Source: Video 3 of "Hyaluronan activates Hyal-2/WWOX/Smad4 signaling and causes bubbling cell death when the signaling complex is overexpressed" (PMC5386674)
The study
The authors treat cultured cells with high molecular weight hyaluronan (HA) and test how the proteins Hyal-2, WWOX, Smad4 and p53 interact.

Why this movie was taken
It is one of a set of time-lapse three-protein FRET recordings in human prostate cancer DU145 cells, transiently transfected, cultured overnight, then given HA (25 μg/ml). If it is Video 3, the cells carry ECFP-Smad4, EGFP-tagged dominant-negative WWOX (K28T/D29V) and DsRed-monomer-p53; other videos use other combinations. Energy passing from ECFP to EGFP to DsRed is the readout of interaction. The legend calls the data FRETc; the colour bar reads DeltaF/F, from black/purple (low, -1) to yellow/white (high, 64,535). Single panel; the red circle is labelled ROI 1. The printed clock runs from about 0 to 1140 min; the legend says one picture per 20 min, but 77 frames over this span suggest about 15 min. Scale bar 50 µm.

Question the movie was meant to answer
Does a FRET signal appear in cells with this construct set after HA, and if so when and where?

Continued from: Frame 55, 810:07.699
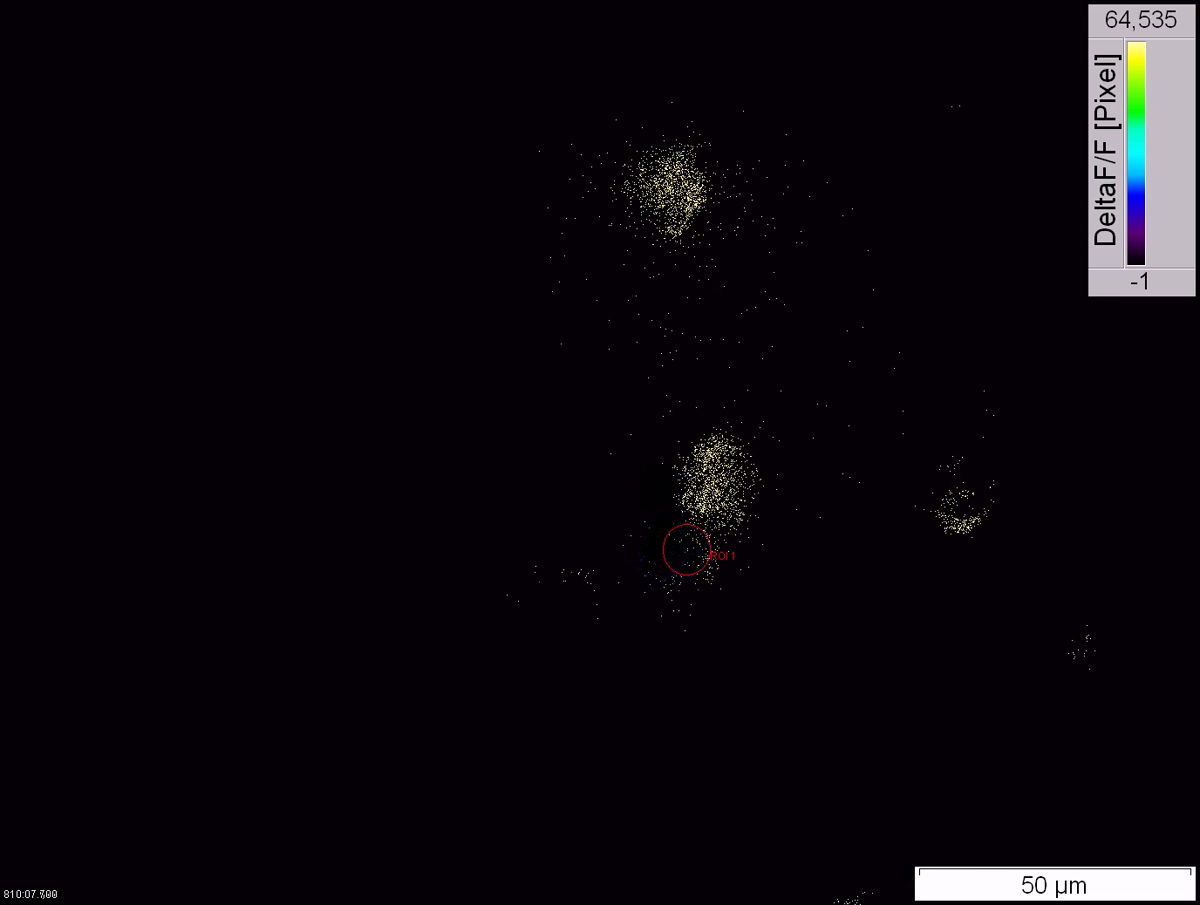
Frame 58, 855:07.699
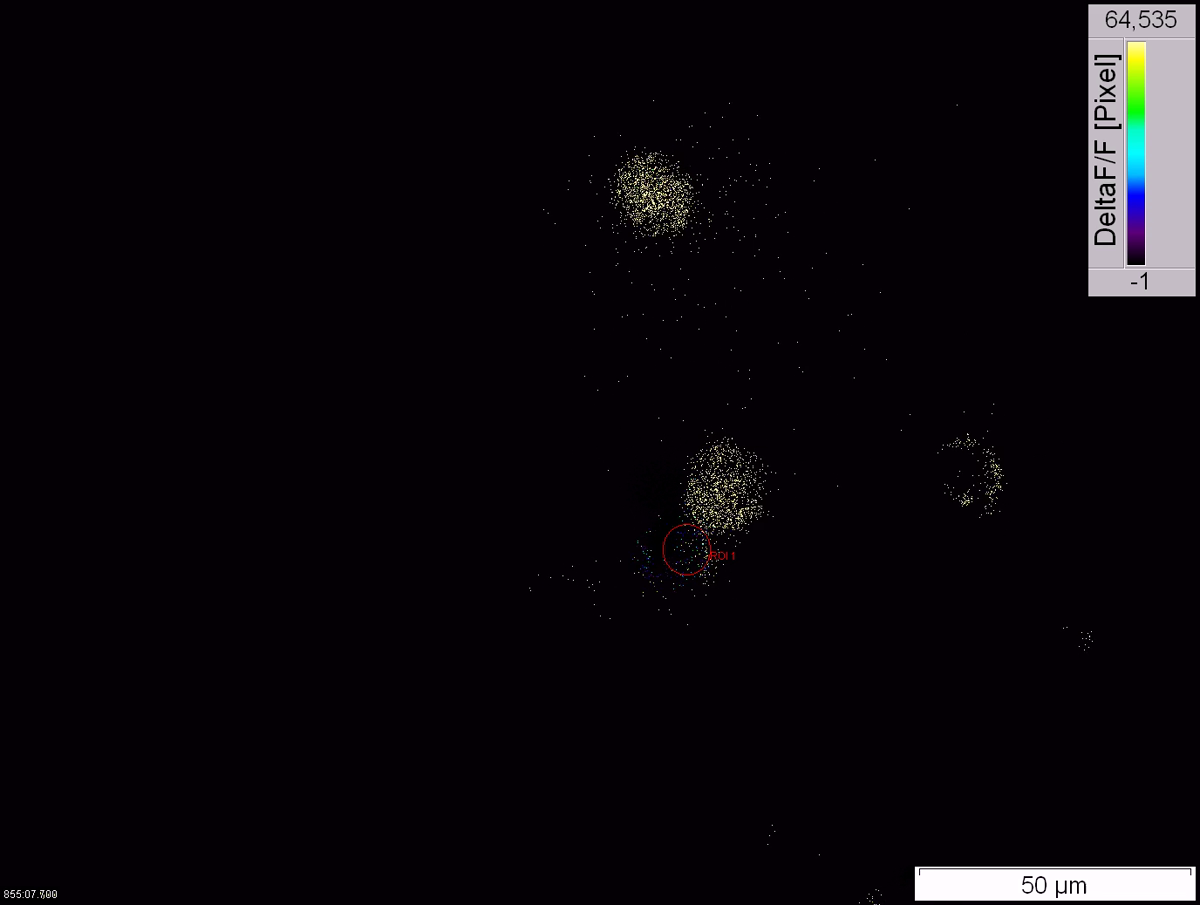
The two main DU145 cells round up slightly and otherwise change little through 855 min. The ROI 1 cell changes from an oval to a fuller, rounder patch about 14 by 17 µm by 840 min and ends only about 2 µm from where it was. A sparse band across it at 825 min soon fills, so it is not a lasting compartment low in tagged protein.

The distant cell wobbles by 1–2 µm until 840 min, then shifts about 2 µm and becomes a more sharply bounded disc. Contraction of the cell body could do this, although better focus could also sharpen the edge.

The neighbour changes most: its signal passes from the lower margin to one flank, then forms an open ring about 11 by 15 µm. A moving cell with weak central signal would fit. The hollow could be a nucleus with little tagged protein or an area with a higher baseline, but its shifting outline makes a fixed baseline footprint an incomplete explanation.

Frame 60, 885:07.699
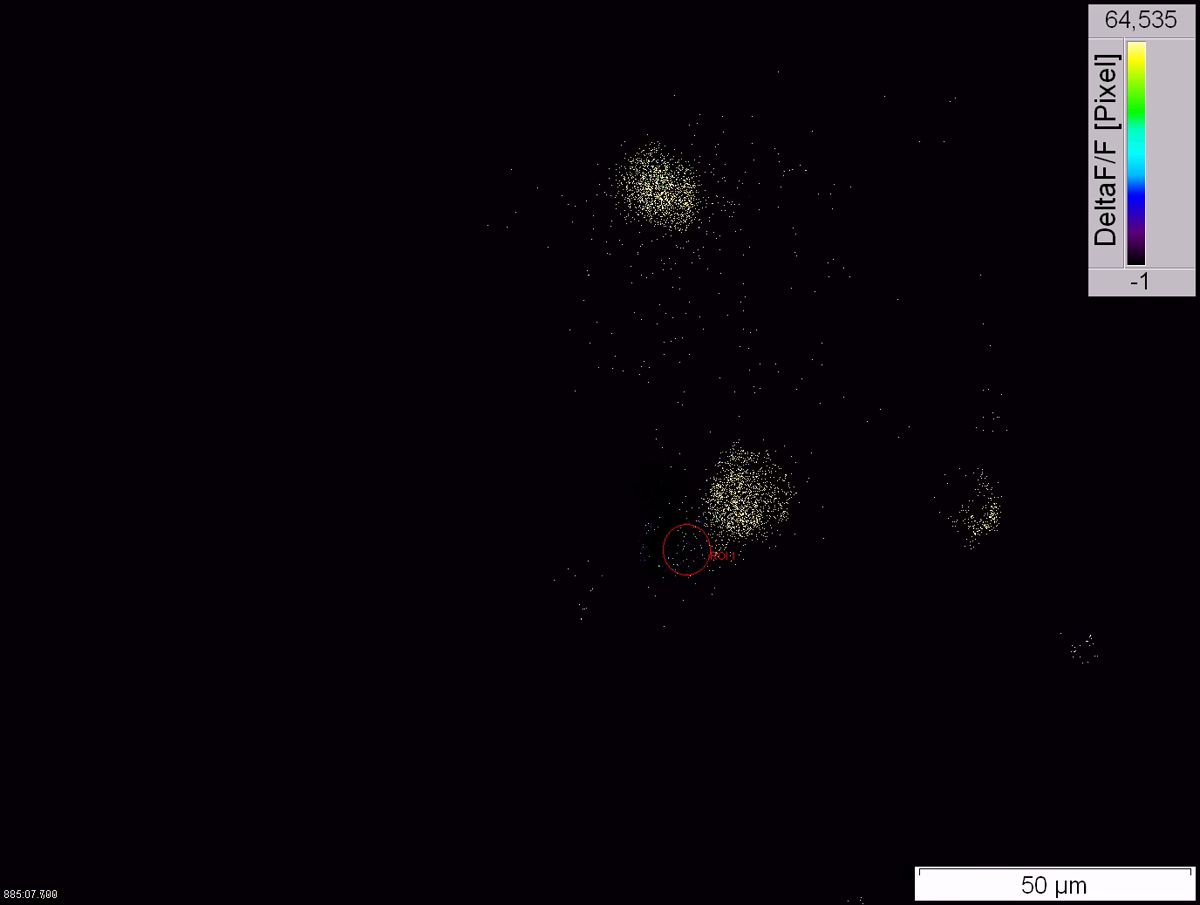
The ROI 1 cell moves away from the circle and takes its signal with it, again as a moving body would and with no sign of a change in binding. Its rounded patch shifts about 4 µm over two successive steps and stays roughly 16 µm wide, with the side facing ROI 1 becoming denser than the far side. Such drift fits slow crawling or a swing of the cell body; the uneven density could come from thickness or from the baseline. Low values persist in and beside the circle.

The distant cell shifts about 2 µm and partly returns, with no clear change in its signal.

The neighbour's open ring collapses within 15 min to a crescent on one flank, then partly refills by 885 min, several micrometres along from its earlier place. This weakens the idea that the hollow was a nucleus with little tagged protein; a moving or reshaping cell margin, or a changing focal plane, fits better.

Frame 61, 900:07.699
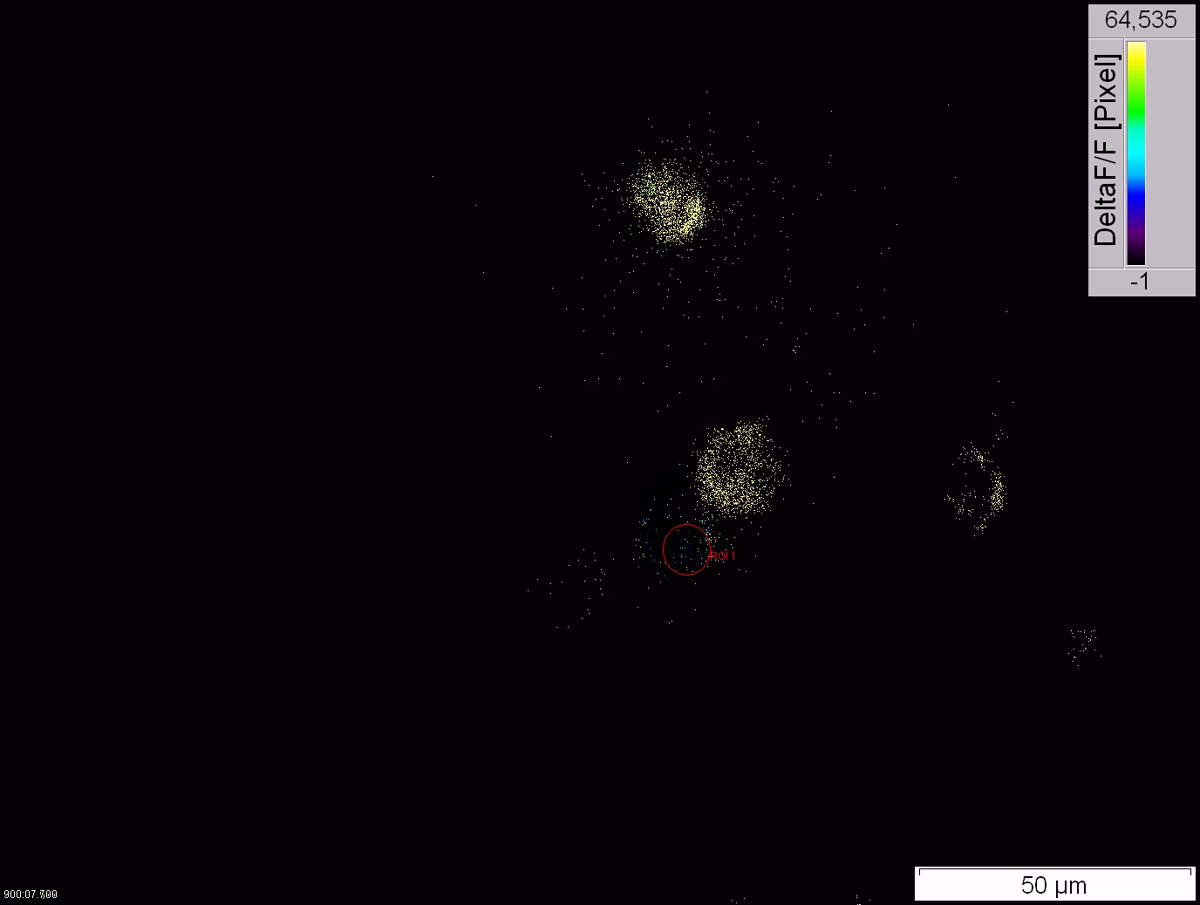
The two main DU145 cells move in nearly opposite directions within 15 min, so stage drift cannot explain both shifts and the signal must be travelling with the cells. The ROI 1 cell moves about 5 µm, farther from the circle, and its signal becomes denser along the margin than in part of its interior. A similar sparse interior filled within 30 min earlier, so uneven thickness or focus is likelier than a lasting nuclear compartment. Low values remain in and beside ROI 1.

The distant cell shifts about 3 µm toward the ROI 1 cell and gains a dense band on its flank in roughly that direction. A leading edge entering space that was dark at baseline would produce this band; local binding there is possible but unproven.

The neighbour reopens into a broken ring, densest on its outer flank. Its return makes a weakly signalling centre, possibly a nucleus, somewhat more plausible than my last note allowed, though a focus change could also reveal and hide it.

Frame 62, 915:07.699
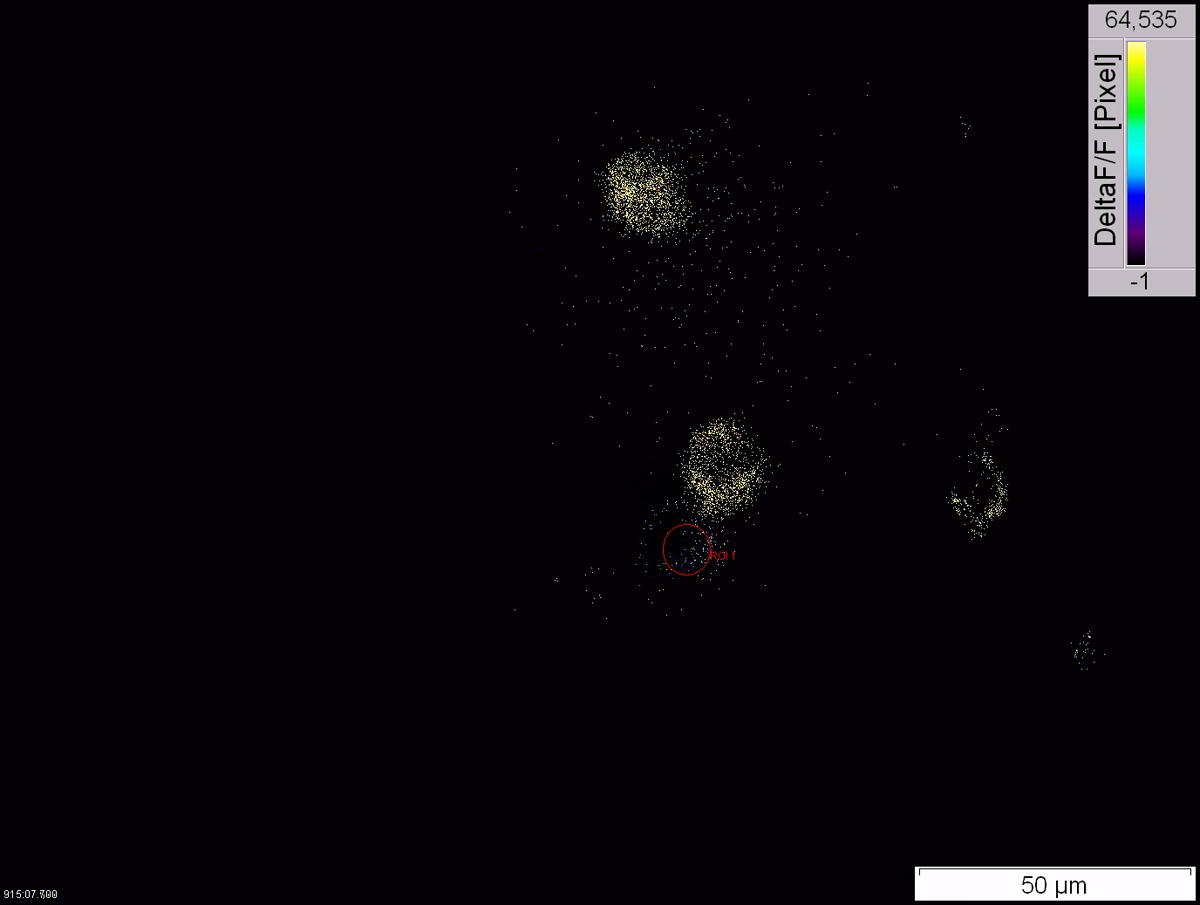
The two main DU145 cells keep reshaping within 15 min. The distant cell reverses course, moving about 4 µm, mostly sideways and slightly away from the ROI 1 cell. Its dense band disappears from the flank facing that cell, and the densest signal now lies on the opposite, advancing side. This switch with direction supports a leading edge entering space dark at baseline, or a shift in cell thickness, and argues against a stable local binding site.

The ROI 1 cell shifts about 3 µm sideways and becomes denser in the part facing the circle, with a sparser area above it. That is not its advancing side, so uneven thickness or focus may matter more here. Low values remain in ROI 1.

The neighbour moves less, so stage drift alone cannot explain both shifts. Its broken ring fills along the margin nearest its lower end while the centre stays weak, which keeps a nucleus plausible but unproven.

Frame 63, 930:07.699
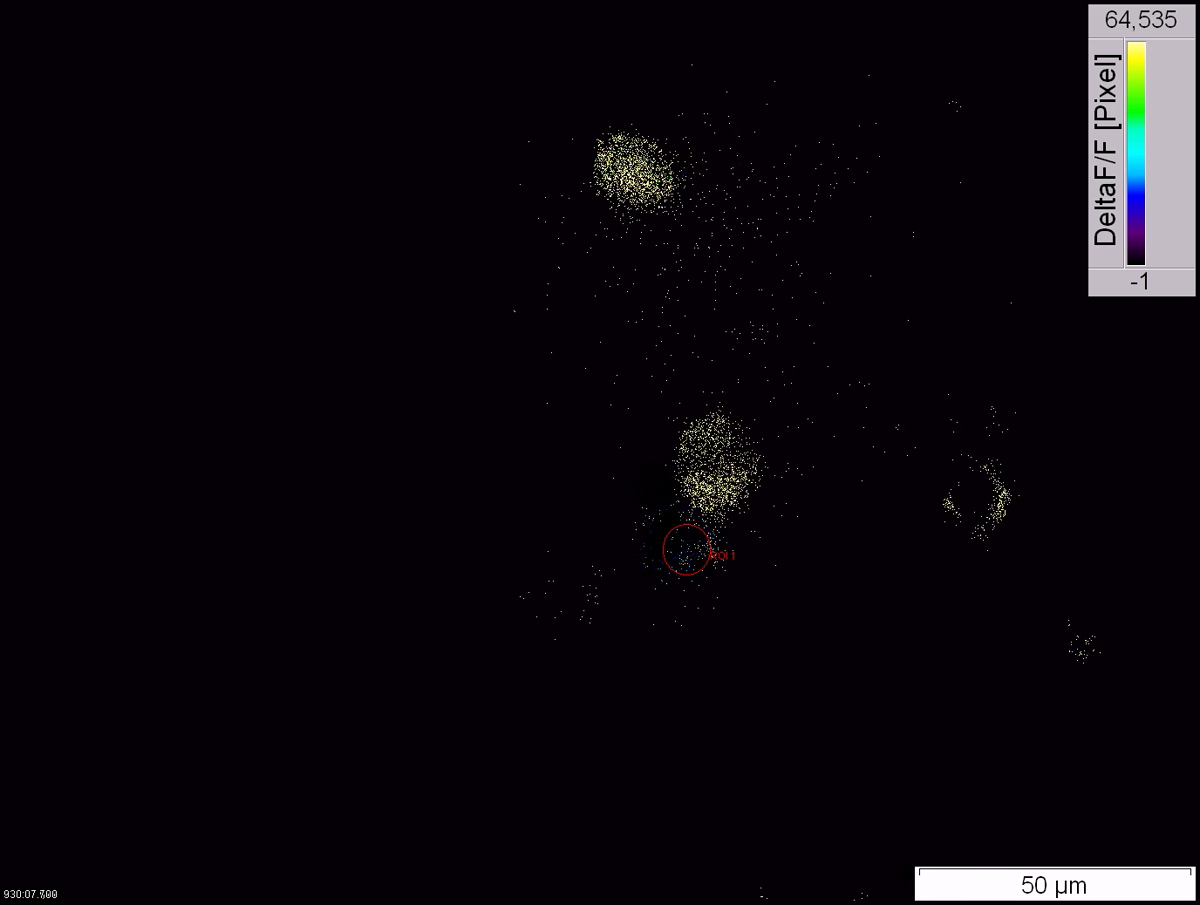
The distant cell keeps migrating, while the ROI 1 cell nearly holds its place. The distant cell moves a further 4 µm or so away from the ROI 1 cell, its second step in that general direction, and its disc becomes a slightly flattened oval. Its signal is now fairly even instead of densest on the advancing side. A moving front entering space dark at baseline should have kept that side densest, so my leading-edge explanation is weaker; changing cell thickness or focus fits better.

The ROI 1 cell shifts only 1–2 µm. Its sparse patch partly fills, but the half facing the circle stays denser, so thickness or focus again explains the pattern better than a fixed compartment. Low values persist in ROI 1.

The neighbour widens slightly and its lower margin thins, leaving signal mainly on two flanks around a clearer hollow. The weak centre has now lasted about 30 min, so a nucleus with little tagged protein remains possible, though a higher baseline there would look the same.

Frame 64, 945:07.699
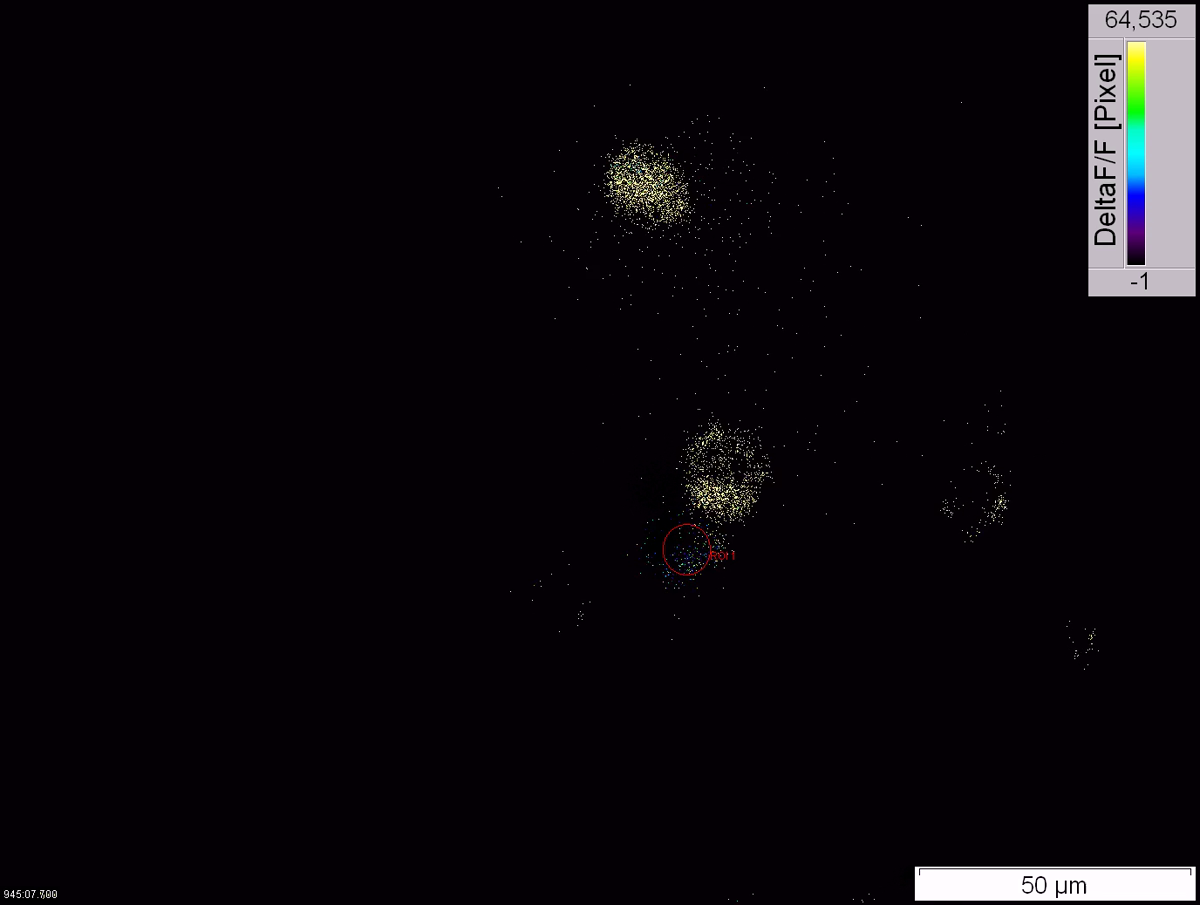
The distant cell reverses again, moving about 3 µm back toward the ROI 1 cell with its shape and density little changed. Such back-and-forth steps suggest a cell wobbling or probing in place more than the sustained migration I proposed last time.

The ROI 1 cell shifts about 2–3 µm. Its sparse area reopens in the half away from the circle, while the dense half has now lasted 30 min and moves with the cell. That fits a feature of the cell itself, such as a thicker region or an uneven distribution of tagged protein, better than a fixed baseline footprint. Low values persist in ROI 1.

The neighbour stays in place but its ring thins on both flanks around the same weak centre. Its signal and the stray signal between the cells both fall by about half, while the distant cell does not, so a small focus change is likelier than a loss of binding at the neighbour's margin.

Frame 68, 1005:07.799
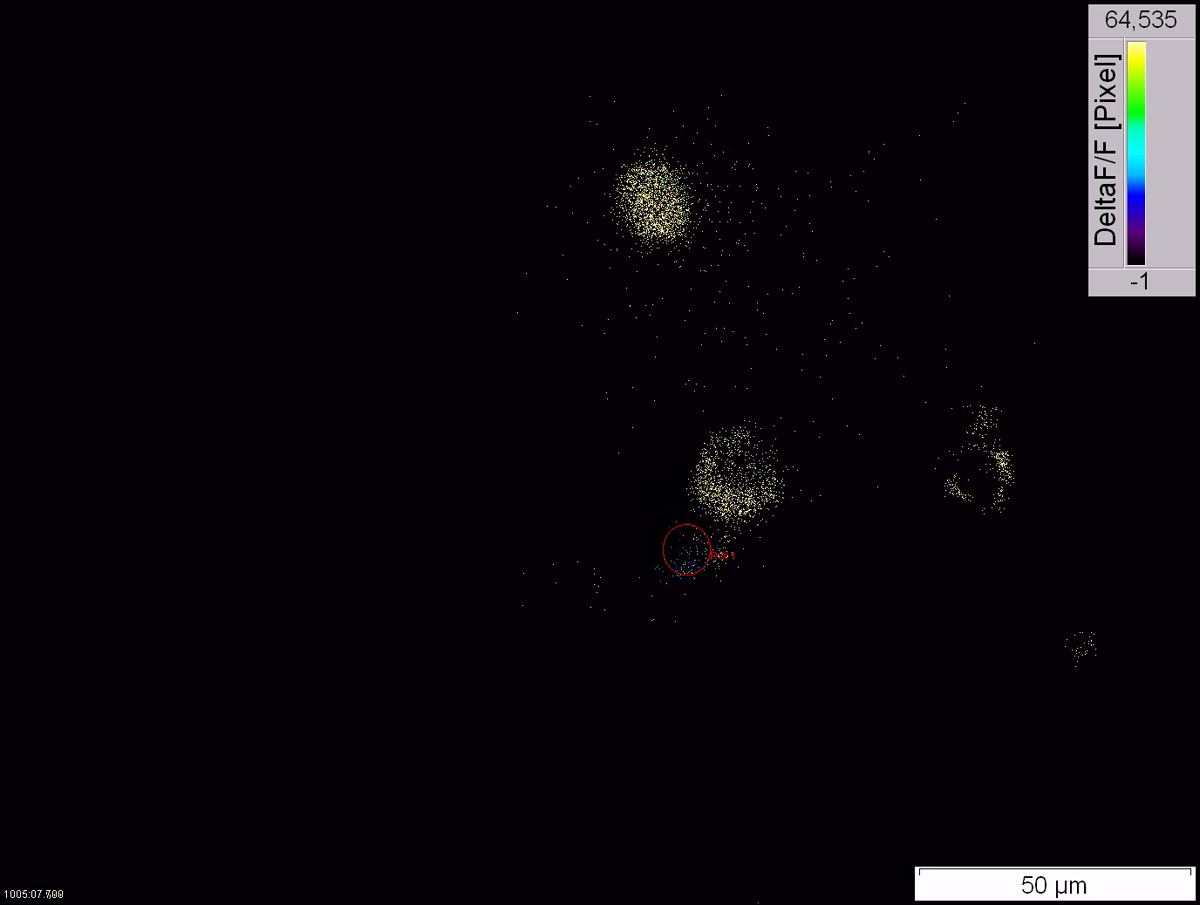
The ROI 1 cell develops a ring-like signal around a sparse interior by 960–975 min, then fills unevenly again by 1005 min. Its half facing the circle has stayed denser for about 90 min, which suggests a thicker region or uneven tagged protein within the cell, while the changing interior fits shape or focus better than a lasting compartment. Low values persist in ROI 1.

The distant cell wobbles until 990 min, then shifts about 3 µm toward the ROI 1 cell and becomes more compact, again without sustained migration.

The neighbour's margin almost vanishes at 975 min; the ROI 1 cell, the stray signal and, slightly, the distant cell dip with it and recover by 990 min, so detection or focus probably faltered for one picture. Its broken ring then returns a few micrometres along, with denser signal on the outer flank and a patch above, perhaps a protrusion. The weak centre moves with the ring, making a fixed baseline footprint less likely and a nucleus with little tagged protein more plausible, though unproven.

